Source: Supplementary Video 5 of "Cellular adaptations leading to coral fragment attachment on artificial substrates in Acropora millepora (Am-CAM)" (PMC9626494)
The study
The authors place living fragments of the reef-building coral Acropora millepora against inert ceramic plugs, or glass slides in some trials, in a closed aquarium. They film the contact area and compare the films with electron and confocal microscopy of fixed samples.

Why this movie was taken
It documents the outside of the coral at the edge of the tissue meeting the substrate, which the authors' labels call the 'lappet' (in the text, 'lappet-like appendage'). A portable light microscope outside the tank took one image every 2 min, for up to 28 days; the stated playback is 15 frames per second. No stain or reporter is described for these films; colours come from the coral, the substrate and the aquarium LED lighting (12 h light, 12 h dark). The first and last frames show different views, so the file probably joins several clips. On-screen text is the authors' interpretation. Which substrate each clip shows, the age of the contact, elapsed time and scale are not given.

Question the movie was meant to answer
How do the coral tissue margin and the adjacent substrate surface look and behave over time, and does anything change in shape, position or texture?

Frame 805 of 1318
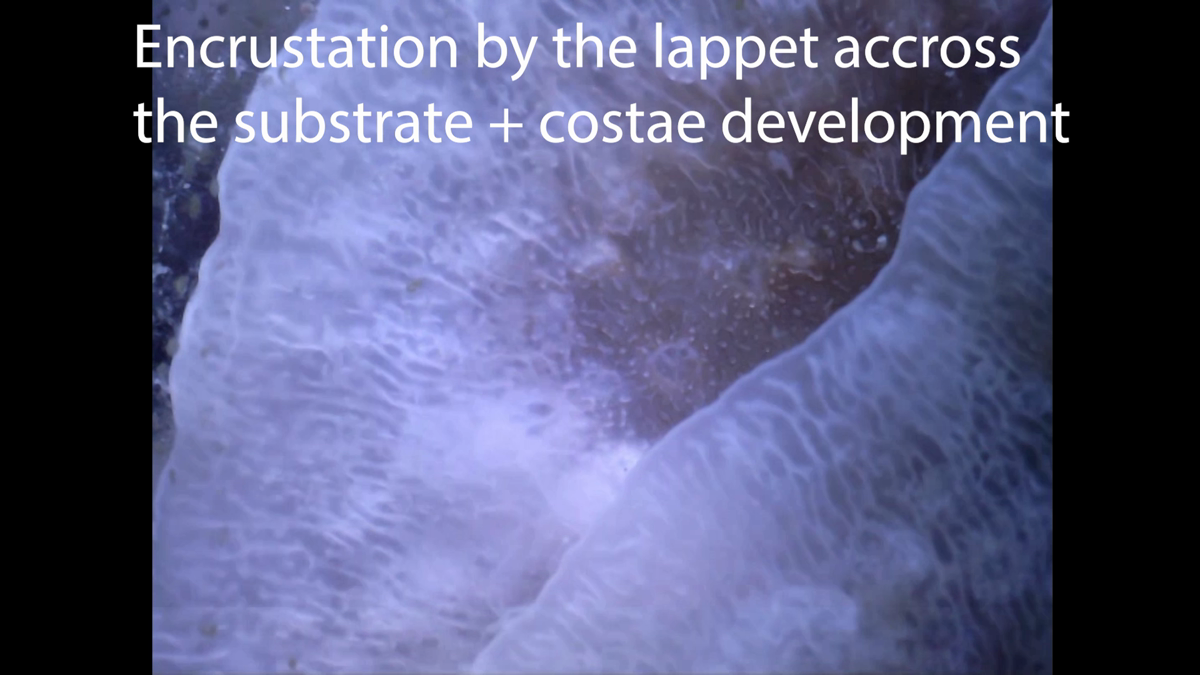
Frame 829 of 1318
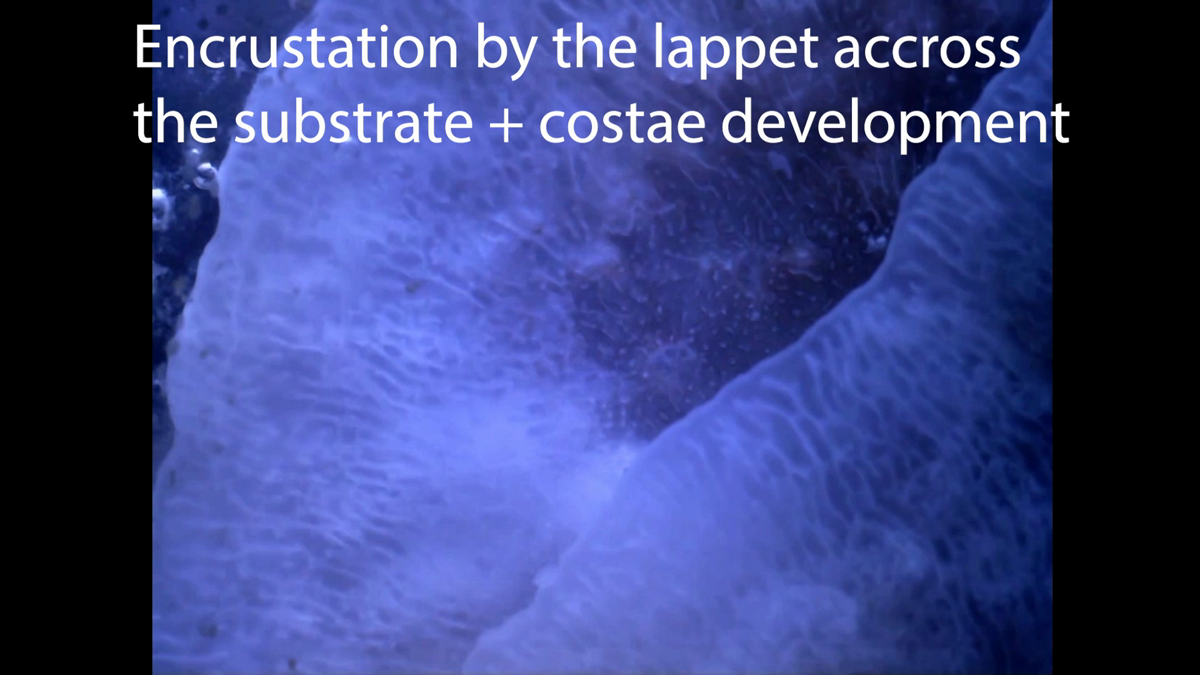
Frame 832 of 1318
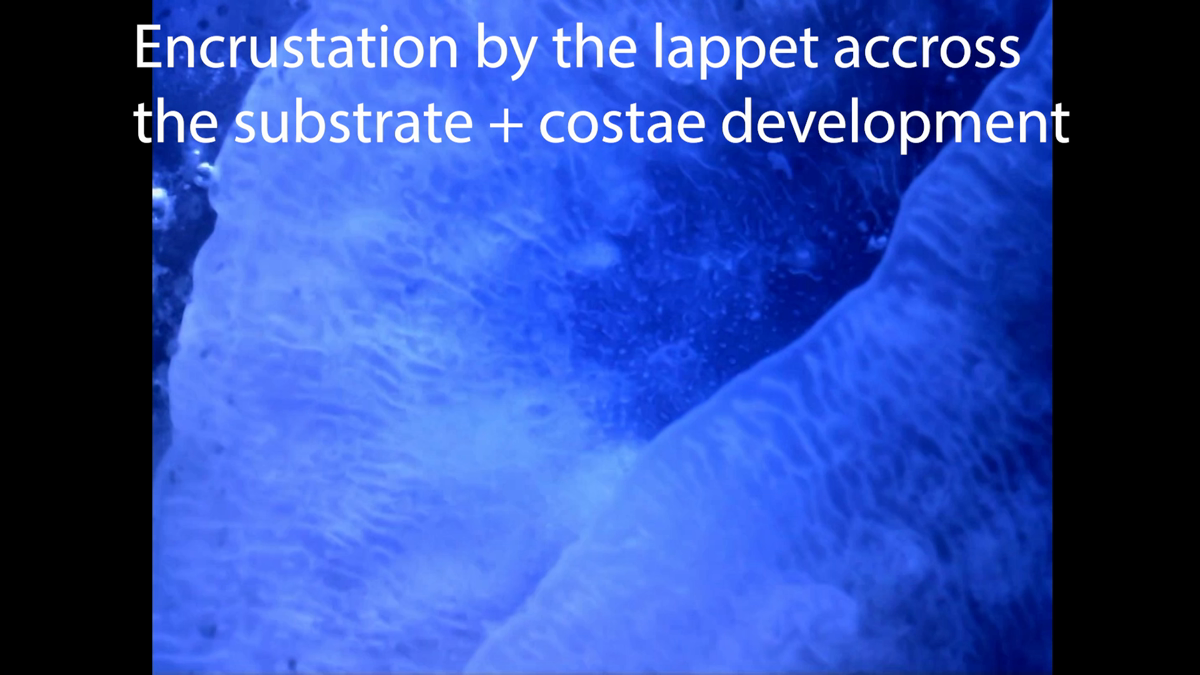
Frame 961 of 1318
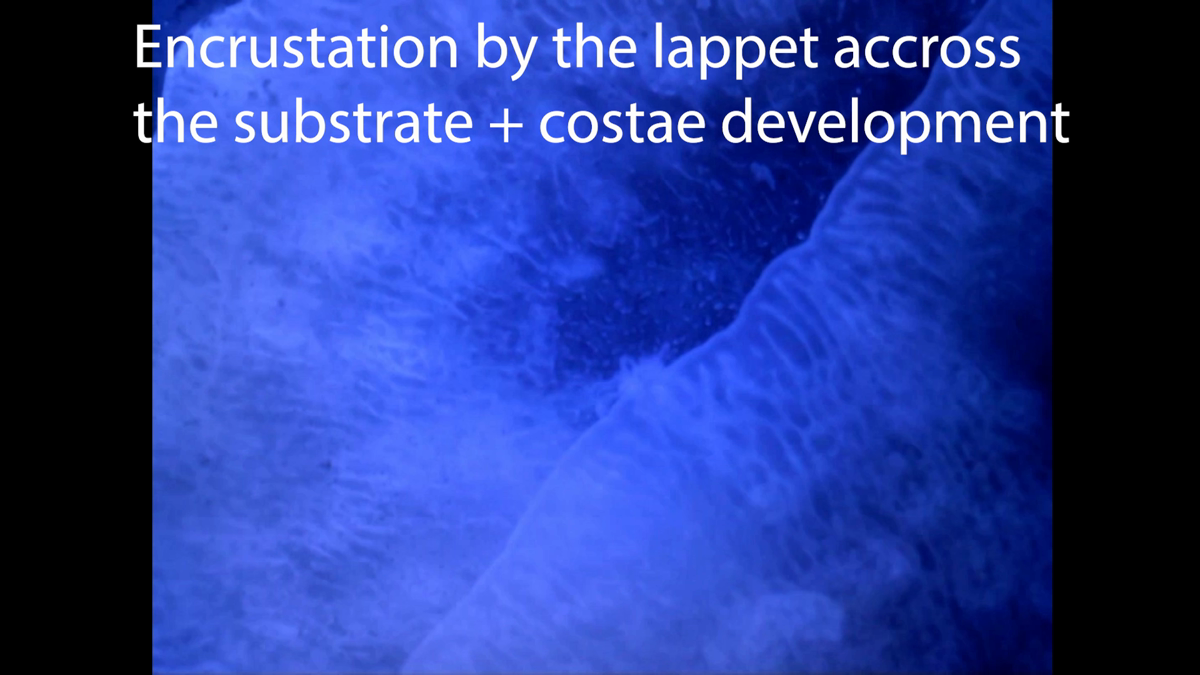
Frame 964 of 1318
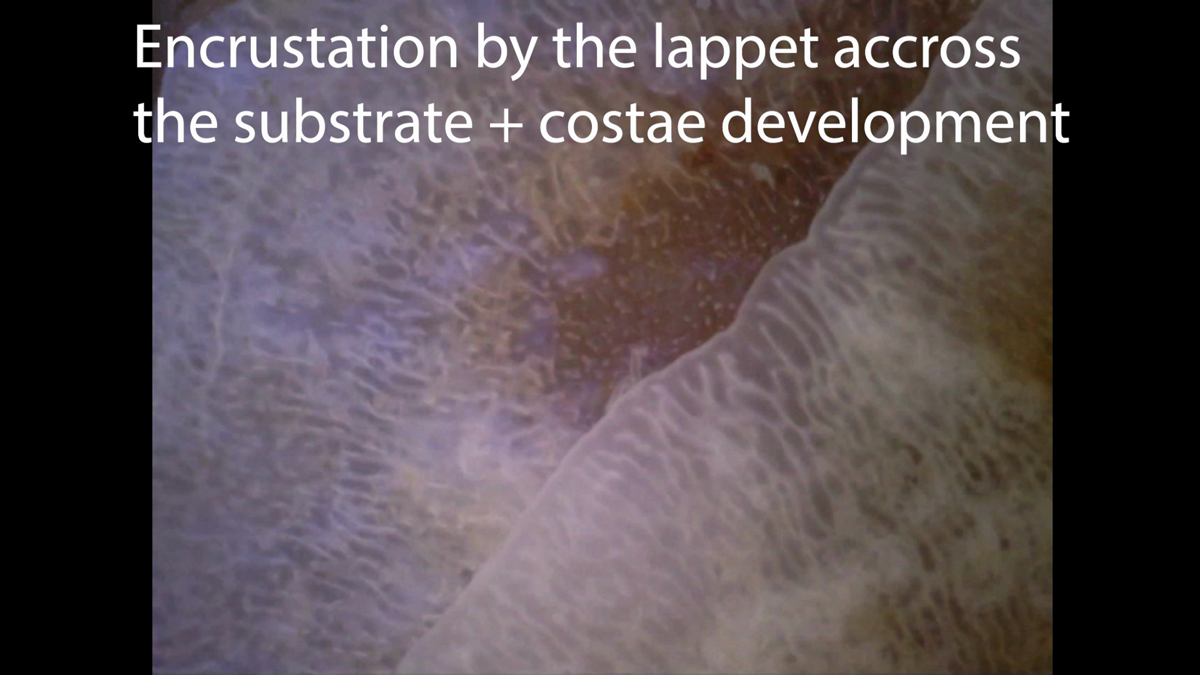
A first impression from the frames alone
The advancing lobe may be overgrowing tissue of its own colony instead of fusing with it. Seen: the surface ahead of the lobe is not plain substrate. It has ridges, rods and dots continuous with the ridged outer sheet, and the lobe's smooth rim covers part of it while the border stays distinct. Known: tissues of one coral genotype commonly fuse on contact. Inference: if the browner surface is living tissue of the same fragment, the lobe is laying a second tier over it, not encrusting bare ground, and some cue must delay fusion. The label 'across the substrate' would then describe only the outer front.

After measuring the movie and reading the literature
Coral edge covers living coral, perhaps behind glass
In one time-lapse clip a pale growing edge of coral steadily hides what looks like living coral beside it without visibly merging, but the two layers were never shown to touch, and algal spots suggest the view may be through glass, with the edge growing on the glass.

What is missing comes first. No section, genotype or depth measurement exists for this border, so contact between the lobe and the surface behind it, and any delay of fusion, are untested. Everything below rests on one lobe in one clip; frames 1051-1318 only replay it.

The observation holds. The browner area has regular dots and a septate ring like a forming corallite, and grades into the ridged outer sheet; similar rings sit on the lobe. By morphology this is living coral. With drift removed, the lobe rim advances at three of three sites, by 67-92 px between frames 805 and 1045, or 13-18 px per light cycle. Features ahead stay still until hidden and ridges behind stay still, so new area is added at the margin. The ring is progressively covered. No fusion is seen, but rim contrast falls at all three sites while exposure changes, so early joining cannot be excluded.

The interpretation is only partly supported. The view may be through a clear plate. Five chosen yellow-green spots on the outer sheet all vanish between frame 913 and 925-928, just after one snail, shell towards the viewer, is in view at 910-913. Spot A, first on dark ground, stays clear after the sheet front passes it. Algae on the near side of glass, grazed off, would explain this, but grazing was not seen. Against it, spot B fades close to background, an unselected census finds six of eight spots gone, not all, and a parallax test was inconclusive. No spot crosses the lobe rim, so the lobe's own depth is unknown. Filaments passing in front of part of the sheet show that not everything is flush with a plate.

If the lobe grows on glass in front of a set-back coral surface, which I rate at even odds, the on-screen 'across the substrate' is right. Thread-like filaments at the border are expected at contact areas and do not prove tissue contact.

The source reports the lappet and its advance. Its Figure 7b has similar lobes, and sections in Figures 7-9 show lappets over substrate or a gap, never over a second living surface. The passages found do not discuss self-overgrowth. Fusion of same-colony fragments over months is known in other genera, so several days without fusion would not be surprising. A 2012 paper on fusion or non-fusion in Acropora, known to me by title only, may already cover it. The four other movies show earlier phases and cannot test the point.

Verdict: overlap in view confirmed; living coral behind it likely; self-overgrowth and delayed fusion not established.

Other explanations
(a) True second tier: lobe resting on living tissue of its own fragment, unfused (25%). For: sharp border, hidden ring, filament-like threads. Against: contact not seen; possible glass view.
(b) One sheet folded over a step (10%). For: the join lies outside the view. Against: ridges behind the rim stay fixed while new area is added.
(c) Brown area is a patch of surface body wall left inside the contact area, as in Fig 1f (compatible with the main reading; 30% as a description of the brown area). For: colour, filaments, pale costate margin. Fig 8c shows such remnant epidermis in section. Against: does not explain the lobe.
(d) Algal film or bare skeleton (3%). Against: septate ring, dots, continuity with the sheet.
(e) Drift or splice (under 2%). Measured and removed; loop excluded.
(f) Two genotypes (5%). Colonies were not genotyped; no record links the clip to one fragment.
(g) Opaque substrate with translucent tissue over buried spots (20%, against the glass view). For: thin tissue can be see-through, spot B fades. Against: spots go together just after the snail.

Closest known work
Nearest opened: PMC9626494 (source): same lappet, costae and filaments; left as new is only the view of the rim hiding coral surface.
PMC12567118 (opened by keyword): same group, Montipora mollis and Pocillopora verrucosa; same lappet-led encrustation; no self-overgrowth in the passages returned. It cites Nothdurft & Webb 2012 'Fusion or non fusion of coral fragments in Acropora', by title the closest work; not found in my search, unread. It may already cover non-fusion.
PMC4614846 (opened by keyword): same-colony fragments of other genera meet and fuse over months; margins meet margins there.
PMC13215181 (opened by keyword): live microCT of growing and retracting margins, Stylophora and Pocillopora; no advance over own living tissue in passages read.
PMC2767510 (abstract opening only): chimeras in wild A. millepora; bears only on the genotype rival.

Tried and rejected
Drift as the cause: removed, advance remains at 3 of 3 sites. Frames 1051-1318 as a repeat: a copy. Rigid sliding of the lobe: lobe body stays with the brown surface to ~2-5 px. Automatic tracking of the septate ring: follows the rim after 862, discarded. Spots crossing the lobe rim: none. Parallax between brown area and lobe: inconclusive. Rim contrast as a fusion measure: falls at 3 of 3 sites but confounded by exposure. Unselected spot census: 6 of 8 gone, not all.

